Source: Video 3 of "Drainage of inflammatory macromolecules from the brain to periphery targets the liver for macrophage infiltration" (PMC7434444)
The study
The authors inject bacterial lipopolysaccharide (LPS), an inflammatory stimulus, into the brain tectum of living zebrafish larvae at 4 days post-fertilization, then image immune cells in peripheral organs, mainly the liver, and test which signals influence their behavior.

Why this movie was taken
It is part of the basic description of macrophages in the liver region after brain-LPS injection. The double transgenic larva carries mpeg1:GFP (green, macrophages) and kdrl:mCherry (red, endothelial cells of blood vessels). It is a single merged 3D view of a live confocal volume 80 µm deep (40x objective), so yellow overlap may come from cells lying at different depths. One z-stack was taken every 90 s for just over 5 h, starting about 8 h after injection; the printed clock counts from the start of imaging. Axes in the opening view are in µm (field about 318 µm). There, a dashed line outlines the liver and white arrows mark some cells. The last frame is framed differently from the first. No uninjected or water-injected control is shown.

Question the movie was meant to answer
Where are macrophages relative to the blood vessels in the liver region, and how do they behave over time?

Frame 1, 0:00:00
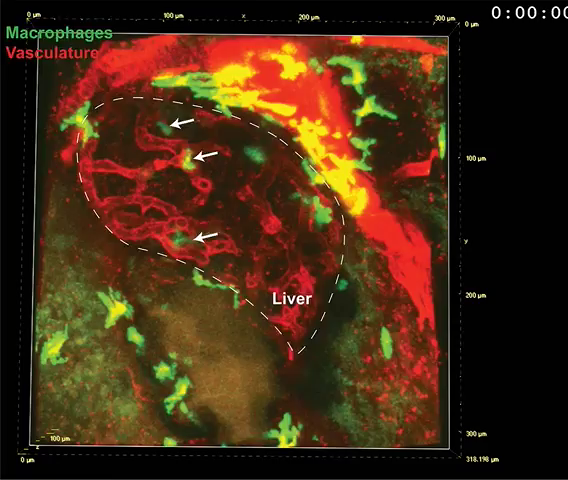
The liver of a larval zebrafish is a mass of hepatocytes, unlabelled and dark here, threaded by sinusoids that carry blood through the organ and back toward the heart. kdrl:mCherry marks their endothelium, so several vessels inside the outline appear as paired walls around a dark lumen. Macrophages, marked by mpeg1:GFP, patrol tissues, engulf microbes and debris, and respond to inflammatory signals; in another movie of this study, from about 3 h after brain LPS, the outlined liver holds only one or two, near its edge. LPS in the tectum could reach them indirectly, through cytokines, or directly, by leaking into the blood. The movie itself can show only where macrophages sit and how they move.

About 8 h after injection, macrophages are already within the liver outline. Two arrowed cells lie on or against sinusoids, the third in a gap beside one, and unarrowed cells sit deeper in the lobe and near its edge. Many more crowd along the large vessel bordering the liver, probably a major vein returning to the heart, while branched cells occupy the tissue beyond it. Overlap with the endothelium cannot separate cells inside a vessel from cells above or below it. Without a control or an earlier frame, recruited macrophages cannot be told from residents.

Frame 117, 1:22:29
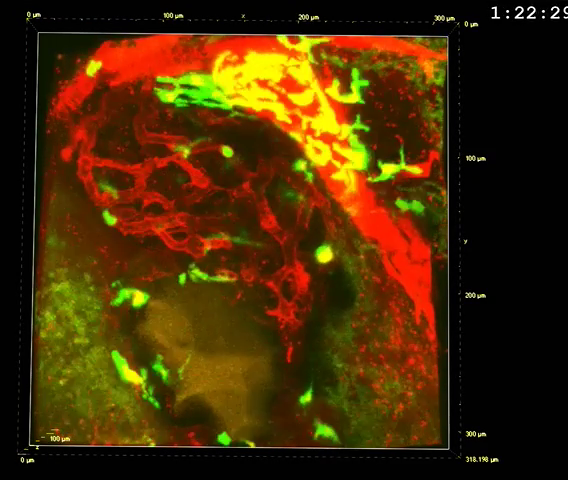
Macrophages are moving and changing shape around a sinusoid network that keeps its layout, so these are changes in cell behaviour rather than vessel remodelling. Within the liver, the middle arrowed macrophage stays on its sinusoid for the whole interval, stretched along the wall and later thinner with fine processes, while the uppermost arrowed cell leaves its position within minutes. Such stretching would fit crawling along or probing the endothelium, but the projection cannot say from which side.

Compact, rounded macrophages appear abruptly, most within a single 90 s stack: on a lower sinusoid from 0:18 to 0:22, over an upper cross-vessel at 0:45, on an upper sinusoid at 0:54, where the cell then holds its place, and on the lower sinusoid again from 0:58. Such sudden arrival could mean delivery by blood or quick movement from another depth; their routes are not resolved. At the upper liver margin, a branched macrophage crawls about 40 µm along the edge between 0:24 and 0:45 and joins the crowd on the large vein. Outside the liver, macrophages extend, retract and shift quickly, probably through actin-driven protrusion. I see no clear net accumulation within the liver, and the brighter signal after the opening partly reflects altered display, not necessarily more GFP.

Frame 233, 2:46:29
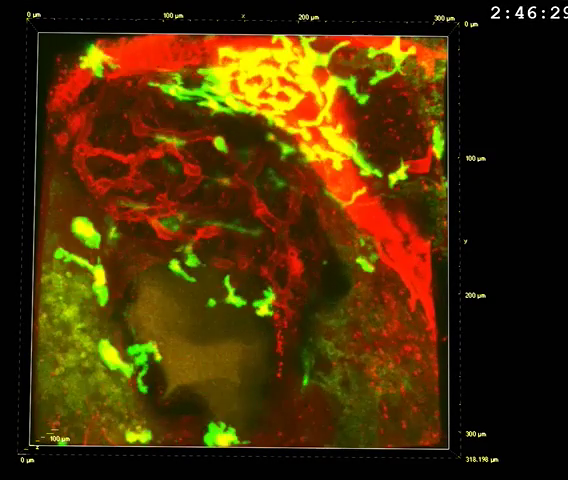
Macrophages are now behaving in two ways. Those around the liver's lower and outer margins roam and reshape, while several among the sinusoids stay put. At the margin, branched cells replace one another within about 15 min, too fast to follow identities. Two small cells appear beside the lower sinusoids at about 2:03, meet or spread into one large branched body by 2:12, and are separate again by 2:43, probably neighbours that overlapped and then parted. More macrophages occupy this lower border than at 1:22, which could reflect recruitment or local traffic through the imaged volume.

Inside the network, the compact macrophage beside the upper sinusoid has held its place for the whole interval, lengthening slightly. This favours a lodged or firmly adherent cell over one merely detaching. A faint, stretched macrophage also persists along a lower sinusoid, patchy from about 2:00 to 2:30. I see no clear filling of the sinusoids with macrophages. Along the large vein, the crowd keeps rearranging its meshwork; one leading cell parts from it at about 2:37 and is now stretched thinly across the vessel, though its depth is unresolved.

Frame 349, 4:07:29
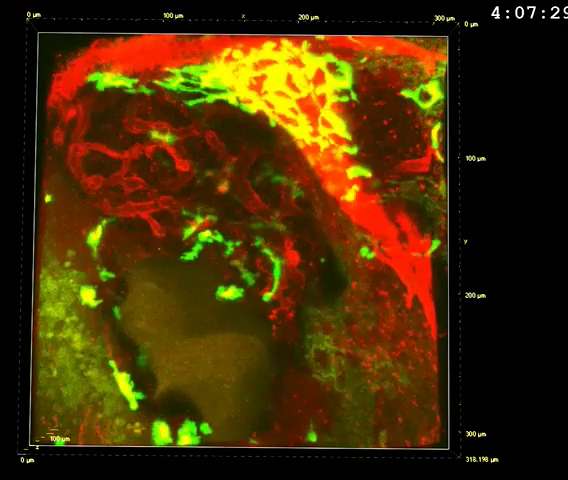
Macrophages increasingly dwell along the liver's lower border while others keep passing through; allowing for tissue drift, the GFP-covered area over the lower lobe more than doubles, though cells above or below the liver also contribute. Beside the lower sinusoids, a branched macrophage reaches the vessels by 3:03 and stays spread over them, with a slender cell just below it that fades after 4:00. Farther along, branched cells by the vascular tuft near the liver's tip stretch into a long curved body by 4:07. Such slow reshaping in place would fit surveying the vessel walls or adhering to them.

Residence is not permanent. The compact macrophage on the upper sinusoid, in place since 0:54, lengthens along that vessel from 3:58, slides along it by 4:04 and is gone by 4:06, as expected of crawling in or along the sinusoid. A large rounded macrophage appears near the upper network at 3:45, shifts about 26 µm within 90 s, then elongates and leaves by 4:00. Another lingers on the vein-facing side from 3:19 and crosses to the vascular tuft between 3:48 and 3:57 at about 4 µm/min, consistent with crawling. The crowd on the vein persists, with no clear flow into the sinusoids.

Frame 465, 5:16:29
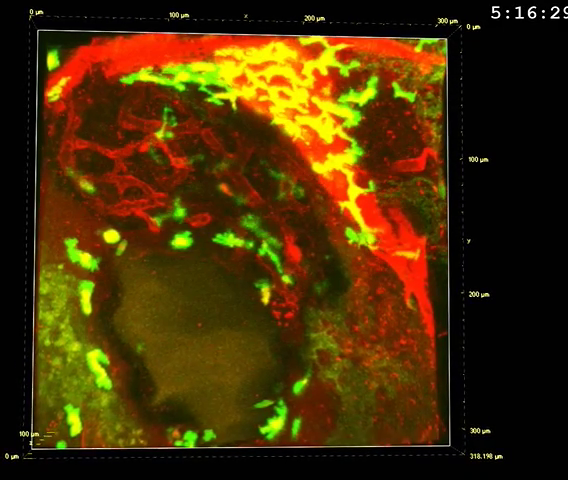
Macrophages are still redistributing, and by the end slightly more seem to lie among the sinusoids. Along the liver's lower border, branched and stretched cells predominate until about 4:48. By 5:15 two compact macrophages sit there, one apparently a branched cell that drew in its processes. This probably reflects actomyosin contraction or weaker adhesion, perhaps before migrating or while engulfing something, though no cargo is visible.

Within the network, a macrophage on an upper sinusoid persists throughout and by 5:15 has extended a thin process away from it, as if probing. Additional faint cells become distinct nearby, which could mean modest recruitment or movement through depth; no entry route is resolved.

On the large vein, macrophages now reach roughly 30 µm farther along the vessel. The advance is patchy: separate clusters lie ahead of the meshwork at 5:00–5:07, a gap still separates it from the leading branched cell at 5:13, and they appear as one chain only at 5:16. Crawling of individual leading cells fits this better than one spreading sheet. The sinusoid layout remains largely stable. The movie thus shows close, dynamic macrophage–vessel association, but cannot prove that cells are inside vessels or that brain LPS caused it.

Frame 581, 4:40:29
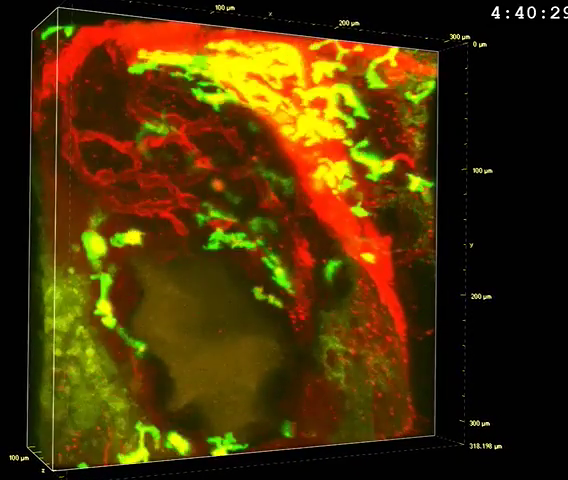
Biological time has not advanced. The final volume is first held at 5:16:29 and tilted, then the view returns to 4:40:29, so differences must be read forward from 4:40 to 5:16.

The tilt shows that macrophages and vessels lie partly at different depths. The end of the branched macrophage beside the large vein slides across its margin and onto it as the angle changes, so that overlap is partly projection. The slide's direction suggests this macrophage lies nearer the viewer than the vein margin, probably over the vessel rather than in its lumen; no comparable shift settles the question for the sinusoid cells.

From 4:40 to 5:16, separate macrophage clusters on this vein give way to a longer branched chain, supporting the earlier advance by crawling or spreading. A curved macrophage between vein and liver disappears, and stretched cells along the outer margin become shorter, separate ones. Sinusoids remain broadly similar, so the macrophages are changing faster than the vessels.

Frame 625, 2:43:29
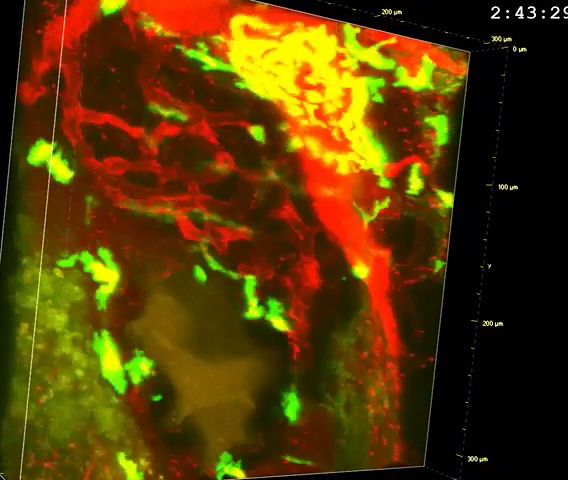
The clock now runs backward as the view turns, so this interval replays 2:43 to 4:40 and is described forward. Macrophages show contrasting residence times on a nearly fixed sinusoid network. One holds the same upper sinusoid throughout, slender at 2:43, shorter around 3:06 and broader by 4:40, as expected of an adherent cell sampling the vessel surface. The compact neighbour is still at its sinusoid at 3:58, beginning to lengthen, and is gone by 4:06. A large macrophage beside the upper vessels, rounded at 3:48 and 3:52, is elongated at 3:58 and gone by 4:00. It shifts sideways relative to the long-staying cell as the view turns, so it lies at another depth, probably nearer the viewer, and is a passing cell over the network rather than one filling that sinusoid.

Along the lower sinusoids, a stretched macrophage fades by about 3:50 while branched cells keep reshaping, and cells nearby become more numerous. From about 3:33, a small body carrying both signals persists. It might be a macrophage with engulfed endothelial material, but autofluorescence or overlap in depth is equally possible. The changing angle still does not show which sinusoid cells are inside vessels.

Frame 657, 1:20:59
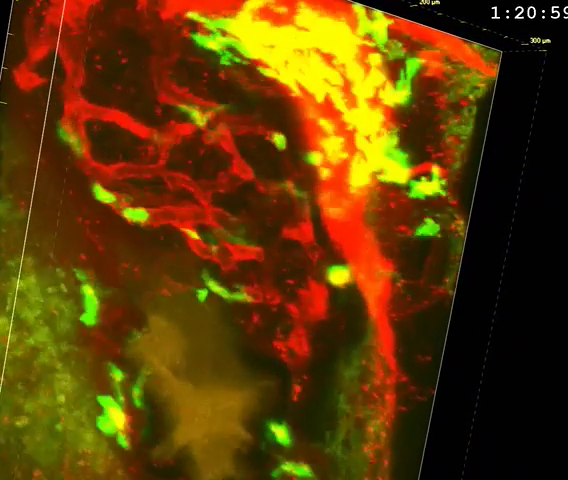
The clock still runs backward, so I describe 1:20 to 2:43 forward. Macrophages hold particular sites among the sinusoids while others pass by, on a largely unchanged vessel network. On the upper sinusoid, the long-staying macrophage is already present at 1:20, branched, and is slender by about 2:02; its compact neighbour also stays throughout. A curved macrophage under the lower sinusoids shortens and lengthens again without leaving, as expected if it pulls in and re-extends protrusions from an anchored position. By contrast, two compact cells lie side by side on the lower sinusoid edge at 1:20 and both are gone by 1:27.

Two small cells appear farther along the lower border at 2:02, where none was evident at 1:52, and a large branched macrophage occupies nearly the same spot by 2:13. They could have spread or merged in projection, or been replaced. A rounded macrophage seems to abut the large vein in this turned view, but face-on at the same times it lies about 40 µm to the liver side, so it is in the tissue between, not on the vein wall. It stays until about 1:35, then elongates and by 1:43 has joined cells at the liver margin. A separate small, spindle-shaped cell lies along the vein's edge from about 1:32.

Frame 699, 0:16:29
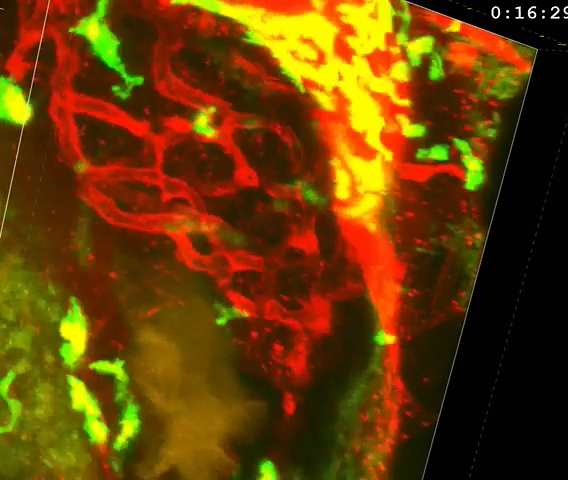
Some macrophages dwell for hours among the sinusoids while others pass through in minutes. The clock runs back to nearly zero and then turns forward, so I describe 0:01 to 1:20 in forward order. The upper sinusoid is already occupied at 0:01 and stays so, and this is the same site that remains occupied in the final stack, so if this is one cell it stays about five hours. That suits a resident or an early, firmly adherent arrival. Its compact neighbour appears at 0:54. Visitors sit on the lower sinusoid edge at 0:18–0:22 and again from 0:58. A large branched macrophage near the upper liver margin is still branched at 0:21, then crawls along the margin toward the vein crowd and out of this closer view.

Near the large vein, a small macrophage moves roughly 50 µm toward the crowd from 0:06 to 0:13, then lingers. About 7 µm/min is fast for macrophages in zebrafish embryos, which average 2–3 µm/min but reach about 8 µm/min in an amoeboid mode (PMC8115330), and it rules out free transport in blood. It overlaps the vein in this turned view, but face-on it sits about 25 µm to the liver side, so it moves in the tissue between them rather than on the vein wall.

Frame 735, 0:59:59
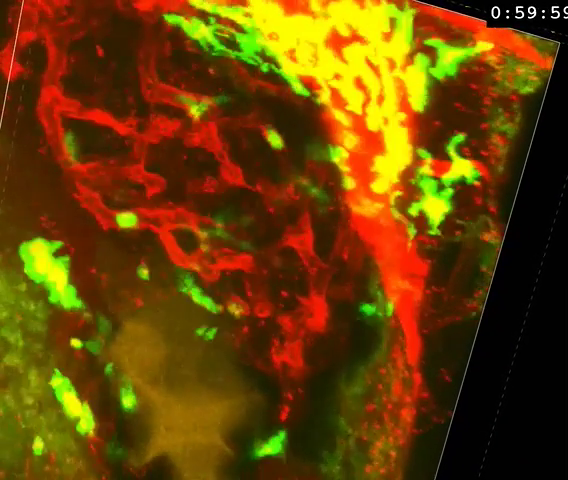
With the clock now running forward, rounded macrophages enter view among the sinusoids while adherent ones reshape in place. One lies over an upper cross-vessel at 0:45–0:46 only; in this turned view it is displaced from the vessel it seemed to fill face-on, so it is probably above it. Another lies higher up in the single stack at 0:52, and the compact neighbour appears on its sinusoid at 0:54, about 50 µm away. If these last two were one cell, it would have covered that distance in 90 s, some 35 µm/min. That is too fast for crawling and would imply carriage by blood; otherwise they are separate visitors, with the neighbour delivered abruptly to the vessel where it lodges. Rounded cells on the lower sinusoids at 0:52 and from 0:58 also appear abruptly and need not be the same cell.

The long-staying upper macrophage narrows, then flattens with thin processes, and a faint cell at a lateral sinusoid junction lengthens along the wall. Both fit adhesion and surveying of endothelium, from an unresolved side. The macrophage overlapping the large vein lingers in the tissue between vein and liver until about 0:40 before shifting.

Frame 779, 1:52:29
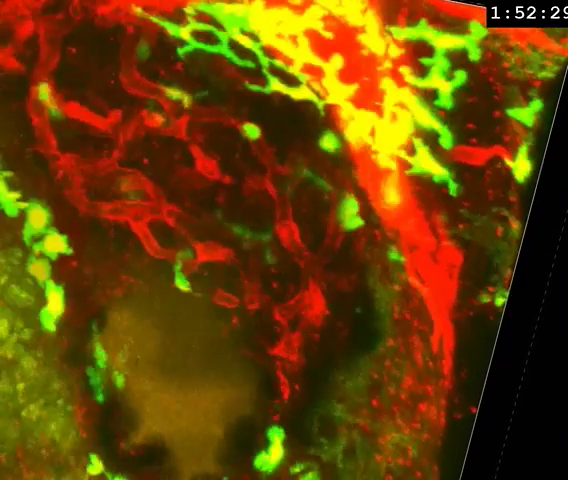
Macrophages with different residence times share the same sinusoid network. The compact neighbour seen at 0:59 now keeps its place, so whatever its route, it has settled; it stays at the same point of the same thin sinusoid in both face-on and turned views, which places it at that vessel's depth. The long-staying upper macrophage also holds its site, and the curved one beneath the lower sinusoids reshapes without leaving. By contrast, the rounded visitor on the lower sinusoid is joined by a second at 1:20, and both are gone by 1:27. The faint macrophage on the lateral vessel wall appears to shift to the next junction by 1:46, consistent with crawling along endothelium.

The crowd on the large vein pushes a lobe along the vessel by 1:35, then loosens into an open meshwork, suggesting cycles of protrusion and retraction. Beyond the vein, a branched macrophage, probably one cell, works outward along a side vessel from 1:26 to 1:46. Between vein and liver, a rounded macrophage rests from 1:10 to 1:35, then elongates and crawls to the liver margin by 1:43, while a separate spindle-shaped cell lies at the vein's edge.

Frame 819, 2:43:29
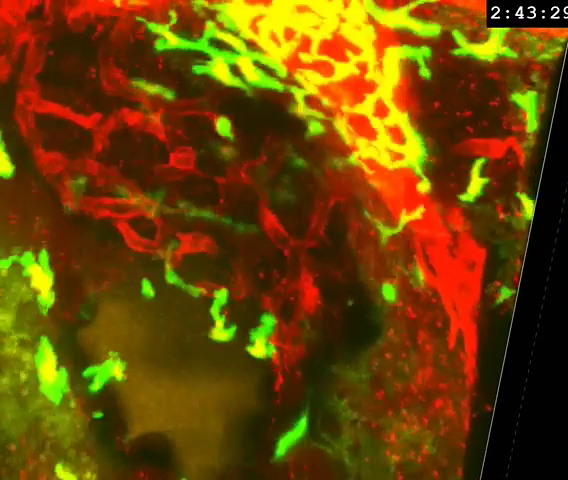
Macrophages on the large vein push forward as a connected front, then one appears to break contact. From 1:59 to 2:17 the crowd's leading edge advances along the vessel, ending in a cell that becomes long and narrow by 2:23. By 2:37 that cell has parted from the meshwork, whose neighbouring branches draw back, and by 2:43 it is a thin, branched macrophage lying across the vein. Traction probably stretched and then freed it. Movement along the surface while keeping contacts suggests adhesive crawling; the side of the wall stays unresolved.

Within the liver, the long-staying upper macrophage and its compact neighbour hold their sites, while the lateral-wall cell is gone by 1:59. Two small macrophages appear at the lower border at 2:03 and look like one large branched body by 2:12; two separate cells lie there at 2:43, and the curved cell stretches toward them. The faint lower-sinusoid macrophage is short and patchy until about 2:31, then forms a long strand by 2:34, perhaps two cells end to end. Other cells pass the upper vessels briefly, at about 2:16 and 2:34.

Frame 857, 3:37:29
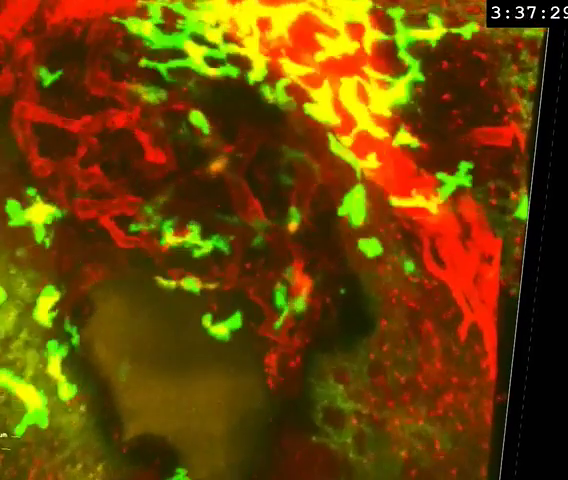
Macrophages at the liver's lower border now engage the sinusoids, and the GFP-covered area over the lower lobe grows two- to threefold in this interval even after allowing for tissue drift. A small compact macrophage below these vessels at 2:43 seems to elongate by 2:52, bridges to a sinusoid by 3:02 and spreads over it by 3:09. It then stays, growing short processes through 3:37: a fast approach followed by slow reshaping, as if directed crawling gave way to adhesion and surveying. Its slender neighbour remains just below. The long upper pair also hold their sites.

On the large vein, the crowd advances again and reaches the separated leader's area by 3:03–3:09, then opens into smaller clusters by 3:37. The break was therefore reversible, consistent with contacts repeatedly forming and yielding under traction.

Two rounded macrophages occupy the vein-facing side of the liver at 3:20 and 3:37, changing shape with little net travel. A small body carrying both signals is present among the sinusoids from about 3:33; it might be a macrophage holding endothelial debris, but autofluorescence is equally possible.

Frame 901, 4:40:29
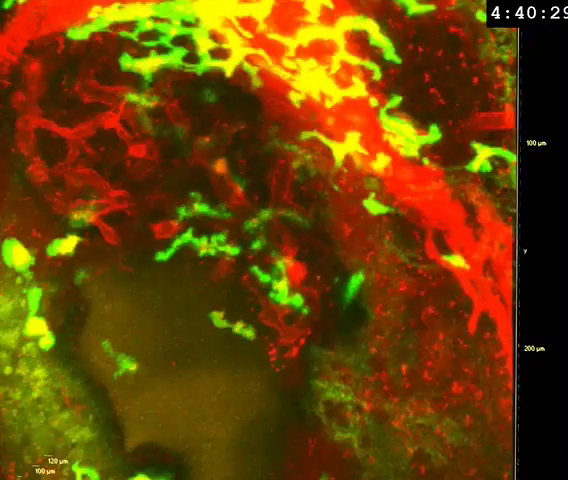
Macrophages along the lower sinusoids stay there but change shape substantially, as expected of adherent cells that extend and retract protrusions while surveying vessels. One beside the lateral sinusoids stretches from a short, patchy body into an arc of about 40 µm by 4:09, then draws back into a branched form by 4:40. The branched macrophage nearby resolves into two strands between 4:00 and 4:16; the slender neighbour fades at the same time, so it may have moved up to form one of them. Higher up, the compact macrophage ends its long stay by lengthening along its sinusoid from 3:58, sliding along it and disappearing by 4:06, which fits crawling in or on the vessel. A large rounded macrophage near the upper network moves quickly at 3:46–3:48, elongates and is gone by 4:00.

On the large vein, the leading macrophages drop back briefly at 3:57, re-extend by 4:04, and then small separate cells and branches occupy the front to 4:40. By about 4:34 this oblique view shows leading cells clear of the vein edge that they overlap face-on at nearly the same time, so those cells lie outside the vein. New sinusoid profiles suggest a depth shift, which could also reveal faint cells.

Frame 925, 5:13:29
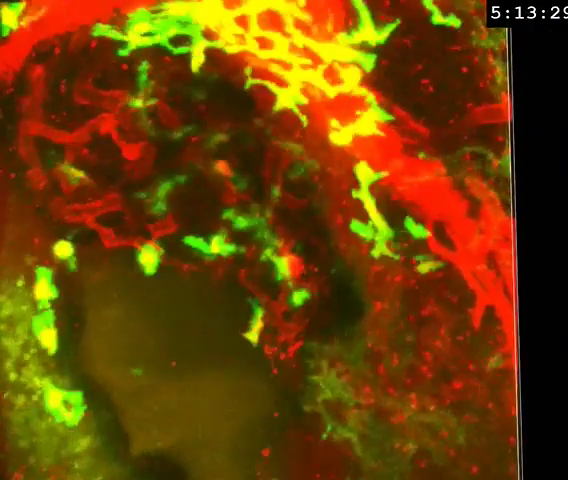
Macrophages on the liver's lower border are rounding up, one after coming in from just below the organ. The cell at the border's outer corner is branched to 4:51, elongated at 4:57 and spherical by 5:13. A second, curved macrophage gathers beneath the sinusoids at 4:57, thickens by 5:03, and by 5:13 lies roughly 12 µm nearer them. Both probably contract their cortex as protrusions retract; rounding after an approach suggests arrest, though contact with the endothelium is unproven. A third rounds up beside the liver's tip at 4:54 and is gone by 5:07, so rounding does not always mean staying.

Among the sinusoids, the long-staying upper macrophage has its thin process by about 4:57 and keeps it. The branched macrophages lower down shorten but remain on the same vessels. Faint cells above them change too quickly to count as recruitment.

On the large vein, the meshwork nearly reaches the cells ahead by 5:03, but a gap separates them by 5:13. The leading branched cell lies beside the vein in this oblique view, yet overlaps it face-on at the same time. It must therefore sit at another depth, outside the lumen, probably in tissue covering the vein.

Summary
Hepatic sinusoids carry blood between hepatocytes, and macrophages crawl, adhere and extend processes around them, probably surveying the vessels. From 8 h after brain LPS, a few macrophages already lie in the liver (0:00), while many more crowd the large bordering vein. One arrowed upper-sinusoid site stays occupied in every stack from 0:00 to 5:16, probably by a single reshaping cell. A compact neighbour appears abruptly at 0:54, lodges for about three hours, then lengthens and slides along its sinusoid from 3:58 and is gone by 4:06. Other rounded visitors appear and vanish within minutes. Around 2:43–3:09 a small macrophage below the liver elongates, reaches a sinusoid and spreads; later, branched cells occupy the lower vessels. By 5:13 two border macrophages are compact, suggesting process retraction.

On the vein, macrophages form a meshwork whose front repeatedly advances and retracts. Sinusoids keep roughly the same layout while the tissue drifts about 20 µm. Allowing for that drift, GFP-covered area over the lower lobe rises roughly five- to tenfold, mostly between 2:40 and 3:40, with no comparable rise in the upper lobe. Macrophages therefore gather in this region, but changes in depth and cells above or below the liver prevent a firm claim of recruitment into it.

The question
The movie answers this partly. Macrophages lie on or beside sinusoids, in gaps between them, along the liver's border and densely over the large vein (0:00, 2:43, 5:16). Some stay for hours while others pass within minutes; they crawl, branch and round up (1:20, 2:43, 5:13). The 3:02–3:09 approach is the clearest apparent arrival at a vessel.

The same stacks seen from several angles settle some positions. Leading macrophages that overlap the large vein face-on lie clear of it when turned (4:34, 5:13), so they are outside its lumen; conversely, cells that seem to touch the vein in the turned view lie 25–40 µm from it face-on (0:31, 1:32). The compact upper cell stays on its sinusoid from every angle, so it is in or against that vessel, but which is unresolved. No cell is seen crossing endothelium. Without controls or earlier imaging of this larva, neither a response to brain LPS nor resident versus recruited identity can be established. In the study's movie of normal larvae, macrophages near the liver also round up and branch within an hour, so shape change alone is not evidence of LPS.

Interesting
1. Macrophages on the large vein keep contacts and advance in cycles, with an apparent break around 2:37 later closed. They may share adhesive tracks or pull on one another. The cycling is fairly clear, as is the position of the leading cells outside the vein; coupling is uncertain. Sparse labelling and laser cutting of contacts would test coupling, with controls showing whether LPS matters.

2. Long-staying and transient macrophages share sinusoids. They could be residents and recruits, or one population switching between adhesion and crawling. Abrupt appearances within 90 s suggest that some visitors may come by blood. The contrast in residence is secure; identities and routes are not. Photoconverting liver macrophages before brain LPS, a dye in the blood, and faster stacks would distinguish these.

3. A small body carrying both signals persists among sinusoids from about 3:33 to near the end. It might be a macrophage containing endothelial debris, but autofluorescence or depth overlap is equally plausible. Confidence is low. Optical sections, spectral imaging, single-transgenic siblings and a lysosomal marker would decide.

